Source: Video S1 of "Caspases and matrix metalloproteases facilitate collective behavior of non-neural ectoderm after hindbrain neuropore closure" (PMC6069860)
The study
The authors film living mouse embryos in ex utero culture during closure of the mid-hindbrain neuropore (MHNP), the last opening of the cranial neural tube, and test with chemical inhibitors what caspases and matrix metalloproteases do in the cells around it.

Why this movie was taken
It compares a control embryo (left column) with one treated with the pan-caspase inhibitor z-VAD-FMK at 200 µM (right column). Both are transgenic for SCAT3, a cytosolic FRET sensor of caspase-3 activation. Top row: Venus/ECFP ratio in colour, from red (1.0, low caspase activity) through yellow and green to blue-violet (0.5, high activity). Bottom row: the CFP channel of the same fields in grey, showing cell bodies and shapes. Fast-scanning confocal microscopy; the printed clock runs from 0 to 720 min. Scale bar 50 µm. The frame interval is not stated for this movie.

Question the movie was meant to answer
How do the cells around the neuropore behave over time in shape, position and caspase activity, and does this differ when caspases are inhibited?

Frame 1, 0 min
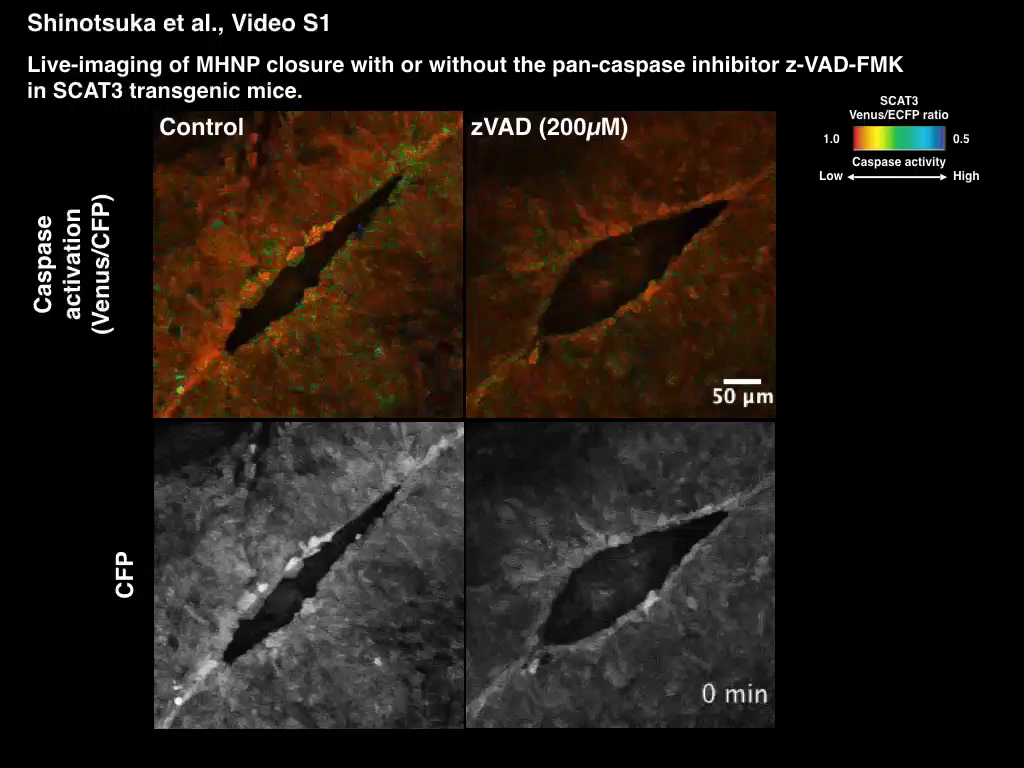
The mouse hindbrain roof is closing its last cranial opening, the MHNP, where two neural folds meet at the dorsal midline. Each fold carries neural ectoderm continuous with surface ectoderm, and cells at their boundary line the rim. In neural tube closure generally, the folds are brought together by tissue bending and actomyosin contraction, rim cells make contact across the gap, and the two epithelia fuse and separate into skin and neural tube. Apoptosis is common at this boundary and along the new midline. SCAT3 joins ECFP to Venus through a caspase-3 cleavage site, so cutting it ends FRET and lowers the Venus/ECFP ratio. z-VAD-FMK blocks caspases, testing whether they shape the behaviour of rim cells.

Both neuropores are still open, as spindles roughly 300 µm long that taper at each end into a CFP-bright midline seam, probably where the folds have already met. Prominent, bright cells, some rounded, stud the rims, most clearly in the control. Most cells keep a high ratio, hence little caspase activity; the control has scattered lower-ratio spots, including a compact, probably apoptotic cell on the seam, though speckle in dim tissue may be noise. The treated gap starts about twice as wide, so closure times alone would be an unfair comparison.

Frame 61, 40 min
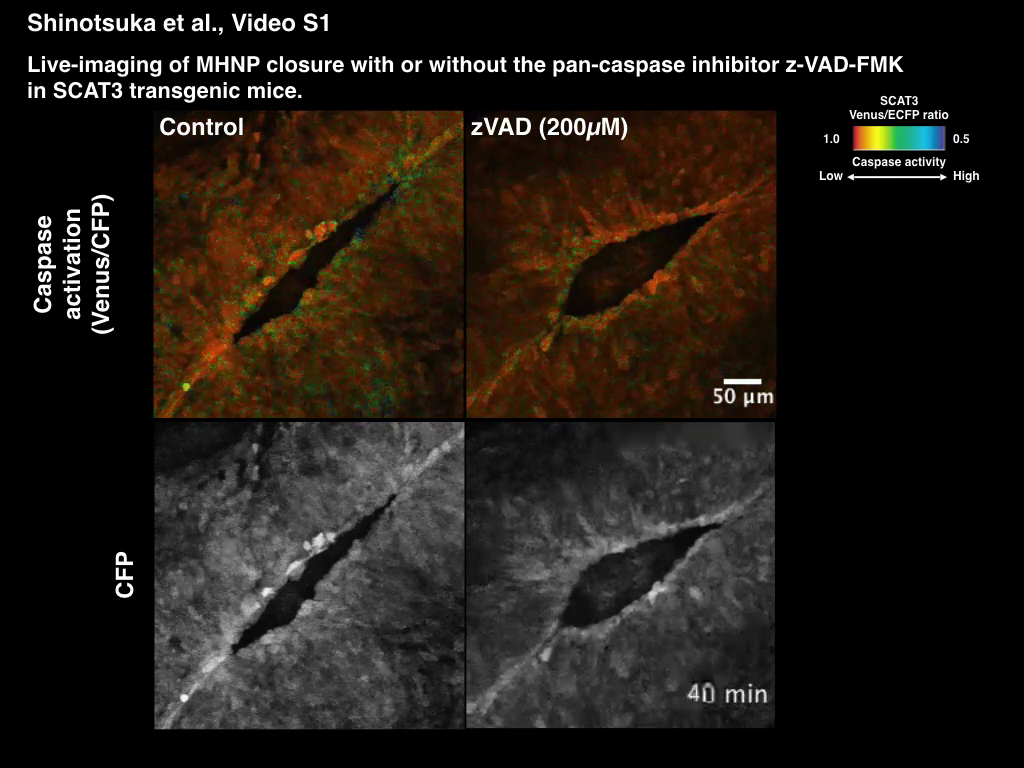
The folds keep approaching in both embryos, so this stage of closure continues with caspases inhibited. The treated neuropore shortens from roughly 310 to 250 µm and narrows clearly, while the control loses perhaps 30 µm. The treated gap retreats mostly from its blunter end, and a bright elongated cell just behind that tip is left farther back along the seam. This fits zippering, with rim cells meeting at the vertex and extending the seam, probably helped by actomyosin tension or fold bending. A change in tissue tilt could exaggerate the shrinkage.

On the treated fold, elongated cells point toward the gap behind the rim, perhaps stretched by its advance. In the control, bright rim cells become rounder and more clustered but mostly keep a high SCAT3 ratio, so the rounding is probably not apoptotic. The compact cell on the control seam persists at an intermediate ratio, still suggesting caspase activation.

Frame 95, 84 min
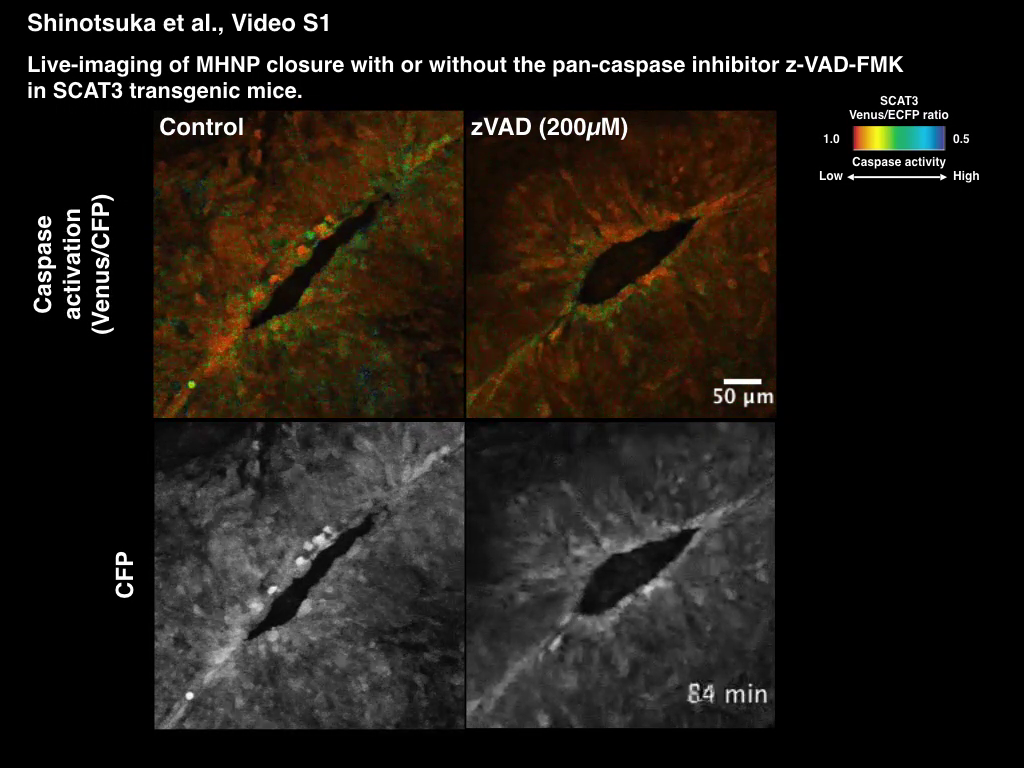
Both neuropores are now zippering from both ends, so the control catches up and caspase inhibition still does not visibly stop closure. The control opening shortens from roughly 300 to 240 µm and the treated one from about 250 to 190 µm. At one control tip, the rims appear to bridge the gap ahead of a tiny remaining pocket, so contact there may be patchy rather than strictly sequential. Elongated cells fan out from this newly closed tip and around the treated gap, as expected if the tissue is pulled toward the midline, though forces are not measured here.

In the control, the clustered rim cells separate into distinct round bodies. One of them drops from a high to a low SCAT3 ratio within about 10 minutes, at 74-84 min, while it is still round, bright and unbroken; its neighbours stay high. Caspase-3 has probably just switched on in that one cell. This qualifies my earlier reading: most rounding still looks non-apoptotic, but some of these cells probably die after rounding. The compact seam cell holds its intermediate ratio and smooth outline. The treated rim shows only diffuse lower-ratio speckle, with no comparable compact cell.

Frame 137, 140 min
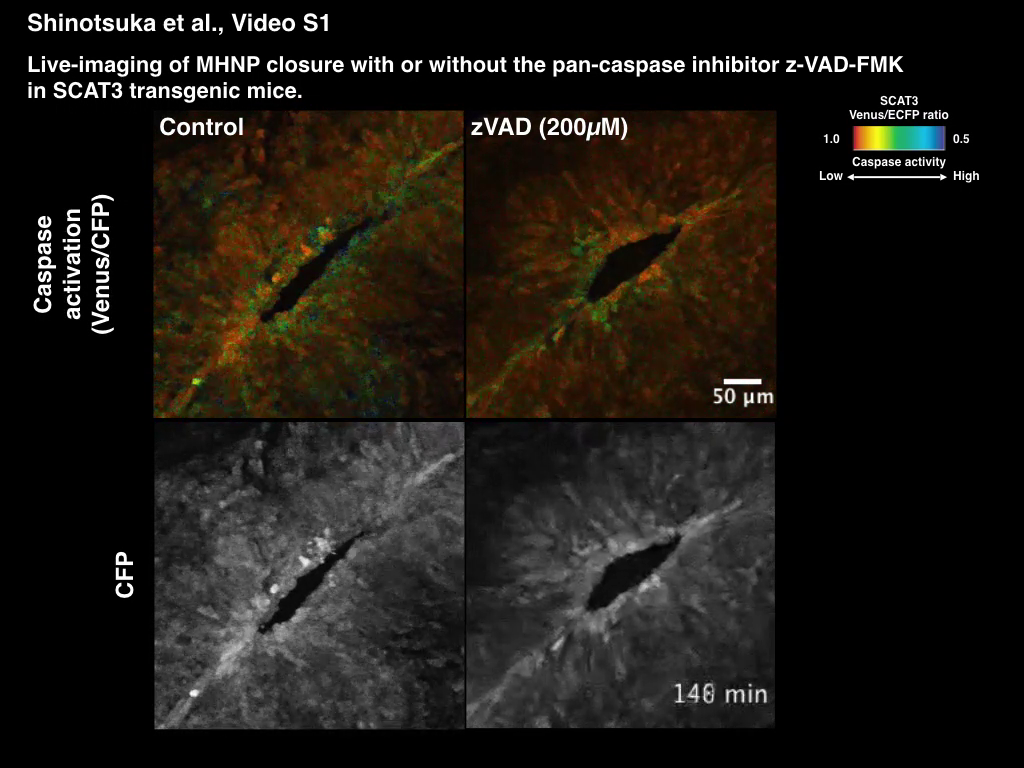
Both neuropores keep zippering at similar absolute rates, each losing roughly 40 µm over about an hour, so caspase activity still does not appear to be needed for this advance. The control opening is now about 200 µm long and the treated one about 155 µm. Treated folds now zip mostly from the sharper tip, whereas the blunter end led at first. In the control, the small pocket beyond the bridged tip seals and joins the seam, supporting patchy contact that is later consolidated.

The clearest difference lies along the control rim. The round cell whose SCAT3 ratio had fallen breaks up between about 100 and 110 min, some 20-30 minutes after the fall, as expected if caspase-3 activation leads to apoptotic fragmentation. Its neighbours in the cluster then lose their smooth outlines too, leaving small bright pieces with mixed ratios, while the next round cell along the rim stays whole at high ratio. The compact seam cell remains and its ratio begins to fall after about 120 min. Treated rim cells show no such fragmentation. Lower-ratio patches spread around their blunter end, but a similar diffuse drop appears along the control rim, so these may be noise rather than caspase activation.

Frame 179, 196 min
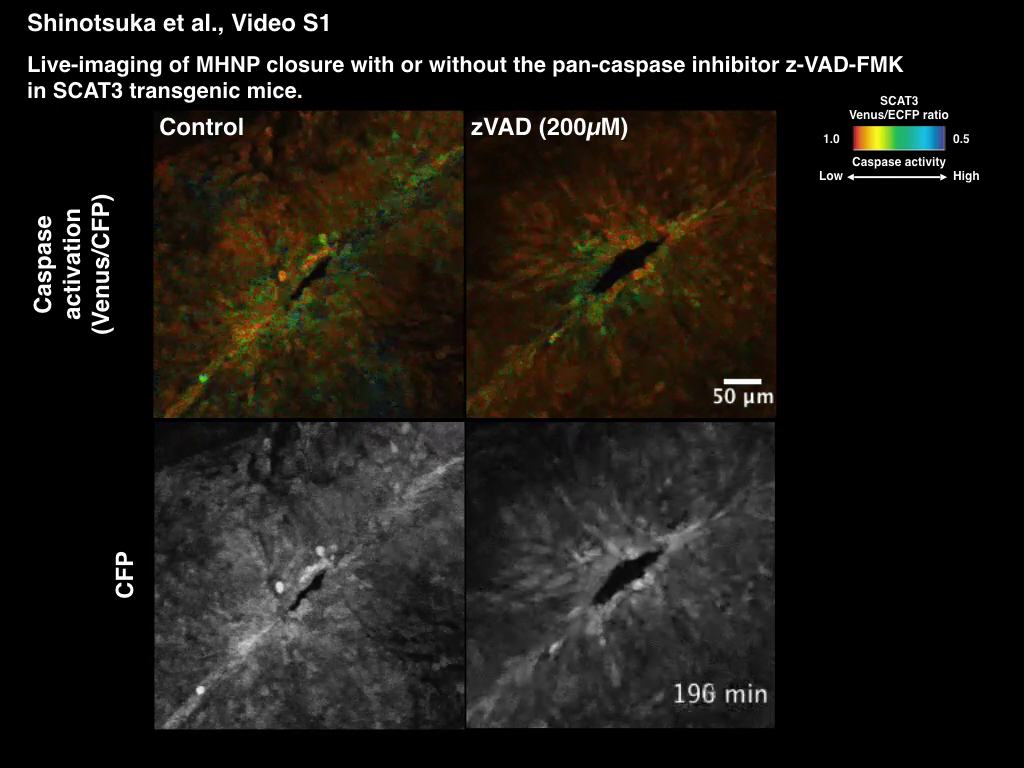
The control folds now zip much faster than the treated ones. The control opening shrinks from about 200 to 65 µm as both tips advance, while the treated one goes from about 155 to 110 µm, mostly from its sharper end, so the similar rates of the last interval no longer hold. Caspase inhibition might slow zippering, but the control gap was already a narrower slit, whose rims need less travel to meet, so two embryos cannot separate drug from geometry.

In the control, one round rim cell stays intact and SCAT3-high for the whole interval while the closing tip passes it, strengthening the case for non-apoptotic rounding. The other high-ratio round cell, next to the broken-up cluster, merges visually with a bright rim cell beneath it and with the near edge of the cluster at about 175-190 min, and together they form a high-ratio streak along the rim. Rounding is therefore reversible here: a cell can probably round, then spread again along the edge without caspase activation. Small round bodies behind the streak keep lower or mixed ratios and may be remnants of dying cells. The seam cell's ratio drops further, but the cell stays smooth and uncleared. Treated rim cells remain bright and mostly high-ratio, with elongated cells behind them still pointing toward the gap.

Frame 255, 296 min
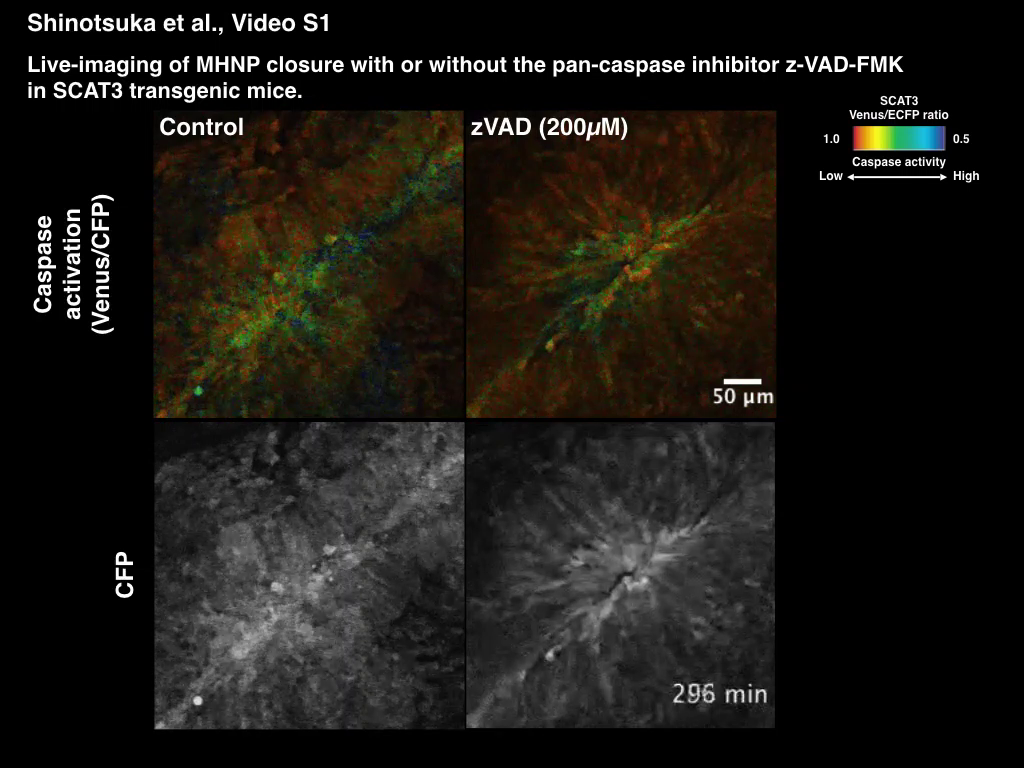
The control neuropore finishes closing by about 216 min: its last slit, roughly 65 µm long, disappears within 20 minutes. The rims were already close, so they probably met along much of their length rather than zippering cell by cell. With caspases inhibited, the treated rims still converge, but more slowly, leaving a hairline slit at most 40 µm long and a few µm wide. Elongated cells now converge on it from both folds like spokes, a pattern that has strengthened steadily as the gap shrank, consistent with continued pull or crawling toward the midline.

On the control seam one cell now runs through the whole sequence expected of apoptosis. From the former rim streak a cell rounds up at a high SCAT3 ratio; its ratio falls between about 243 and 265 min while it is still whole, and at 275-280 min it breaks into small round bodies, with a faint dark spot beside them. Caspase activation thus precedes break-up by roughly half an hour, as it did in the rim cell that died earlier. The isolated seam cell also reaches a low ratio but neither fragments nor is cleared. The large round cell beside the former gap persists, now dimmer and at an intermediate ratio, so its fate is less certain than I suggested. Treated rim cells stay bright and mostly high-ratio, without comparable fragmentation.

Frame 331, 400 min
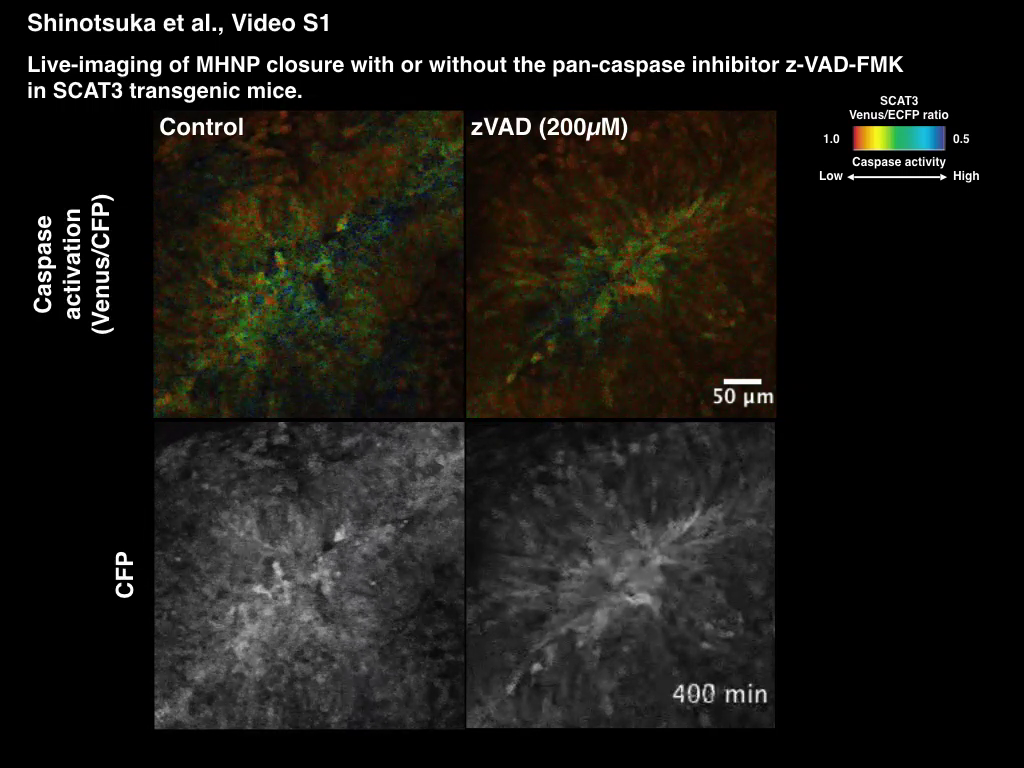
The neuropore with caspases inhibited now closes: its open slit is gone by about 310 min, roughly 95 minutes after the control, and a faint dark line along the join fades by about 350 min, leaving a small pit near a bright, SCAT3-high cell. From the same open area, about 4,000 µm², the control needed some 105 minutes and the treated embryo some 165, so the wider start explains only part of the delay, though this is one pair. Complete caspase activity is probably not required for these rims to meet. Elongated cells keep radiating from the new junction, so their orientation outlasts closure, although it is already weakening.

The control midline is still remodelling. Next to the spot where the seam cell broke up, a small dark pit opens clearly from about 320 min and enlarges; losing a cell may have left a local gap or dip, so the closure at 216 min may not have been complete fusion. A broader dim band also appears along the midline, perhaps a shallow groove. The large round cell elongates and branches at a fairly high ratio, which favours a living, shape-changing cell. The isolated low-ratio seam cell, still smooth and bright at 321 min, is gone two minutes later. That suits shedding from the surface better than slow digestion, and recalls round, caspase-positive cells that cling to the closing folds without fragmenting and then detach (PMC6162505); a loss from the focal plane is also possible.

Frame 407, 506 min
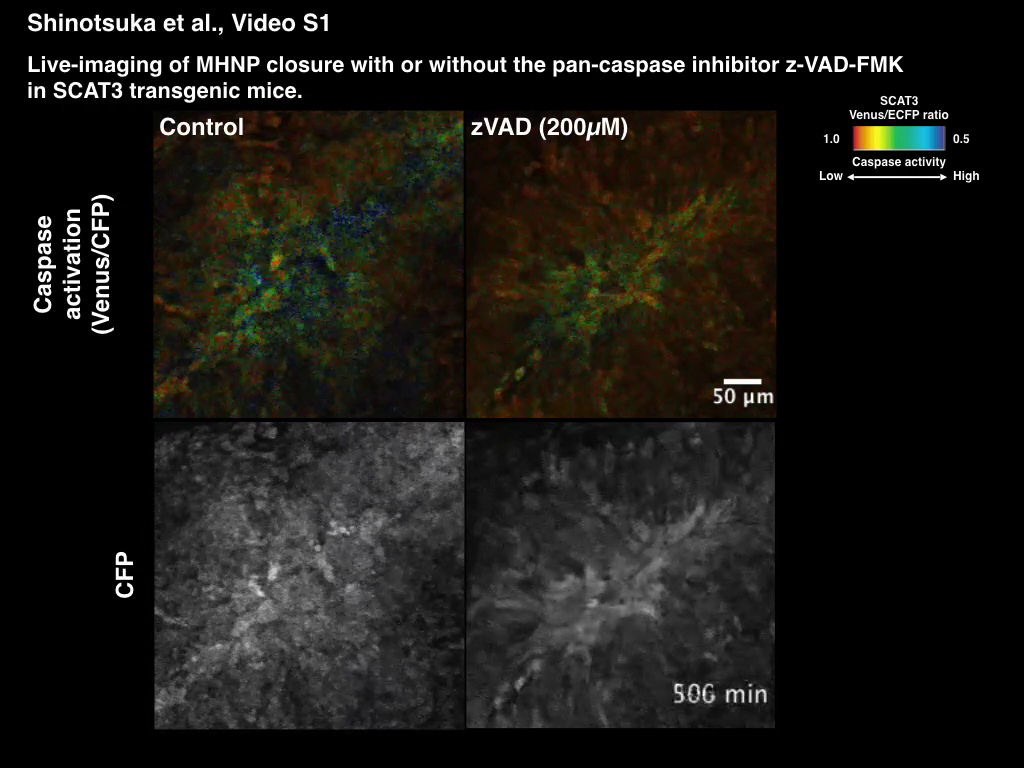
The control midline loses another cell, probably by apoptosis, while its pit narrows without sealing for good. The pit shrinks sharply by about 436 min, is open again by 445 min, almost vanishes near 486-495 min and is reopening at 506 min, so apposition here is repeatedly made and lost. The bright cell beside it stays compact while its SCAT3 ratio drifts down from about 410 min and is low by 433-450 min. It becomes irregular at about 460 min and breaks into a row of small bright bodies along the seam by 484-506 min. Caspase activation followed by fragmentation is the likely sequence, although the surrounding seam is also low-ratio. The branched cell's region resolves into two elongated bodies: one falls to a low ratio by about 480 min, the other stays high. Living and dying cells may therefore sit side by side.

With caspases inhibited, the closed junction keeps its radiating cells, though less strictly aligned, and the pit becomes indistinct. Broad, mostly high-ratio cells now cover the centre, perhaps spreading as the surface consolidates. Elongated cells farther along the treated seam shift and change shape but stay intact, without comparable fragmentation.

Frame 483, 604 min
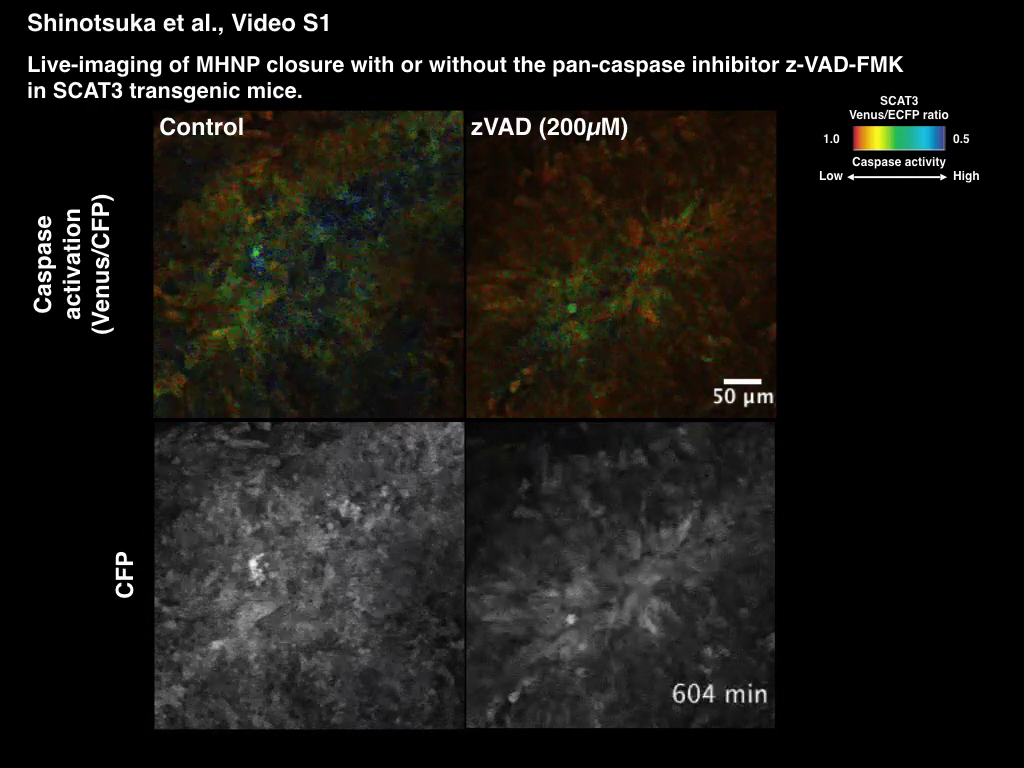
The control midline is still losing cells after closure. Of the two neighbouring elongated bodies, the one already at low SCAT3 ratio breaks into about three small round pieces by 545-560 min. The other stays high-ratio until about 580 min, then drops, leaving a compact, bright, low-ratio clump at 604 min. A ratio fall followed by rounding and break-up fits apoptosis, so the branched cell I favoured as living may have died later, although its identity through the cluster is uncertain. The earlier row of small bodies spreads into a looser group, probably debris being displaced or engulfed. The dark pit beside it is widest at about 510-540 min and closes by about 573 min, the most lasting seal so far.

With caspases inhibited, one cell at the junction becomes a compact sphere about 12 µm across, and its ratio falls from high to intermediate between about 583 and 604 min. It may be dying through incomplete or fading inhibition, but it has not fragmented. The radiating cells persist around it, and the elongated seam cells remain intact and high-ratio.

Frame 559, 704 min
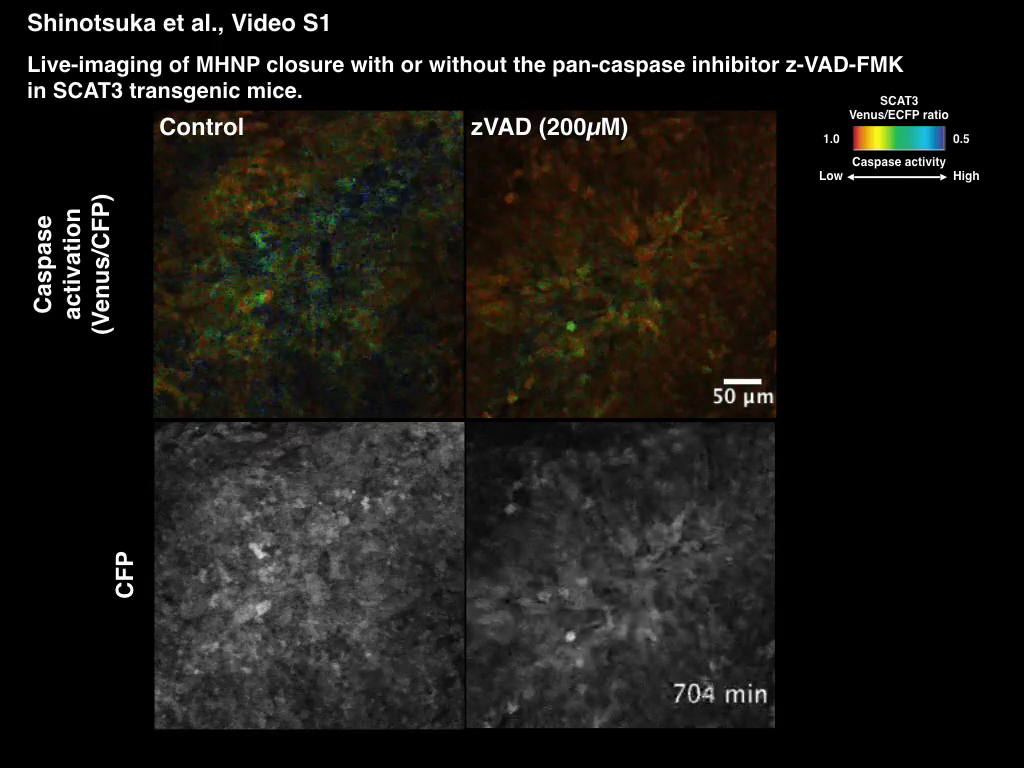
The control midline is holding debris more than losing new cells. The low-ratio clump splits and its bright core shrinks to roughly half its area between 604 and 704 min, but the core stays bright. The looser group of small bodies scatters along the seam without a clear net loss, so engulfment or shedding must be slow, if it is happening at all. A nearby seam cell becomes brighter and more distinct, with a high-ratio part beside low-ratio signal at 704 min, so it may be a live cell touching debris or a cell starting to die. A dim patch in the midline tissue deepens into a distinct dark oval from about 675 min; without a depth view, it could be a shallow dip or a dim cell.

With caspases inhibited, the spherical junction cell stays intact at an intermediate ratio and constant size for at least 100 min. That favours rounding with partial sensor cleavage, or a stalled death, over fragmenting apoptosis. Other bright rounded cells appear nearby and farther out on the fold, the latter mostly high-ratio. The radiating pattern has loosened almost to its starting level, probably as pull toward the closed junction relaxes.

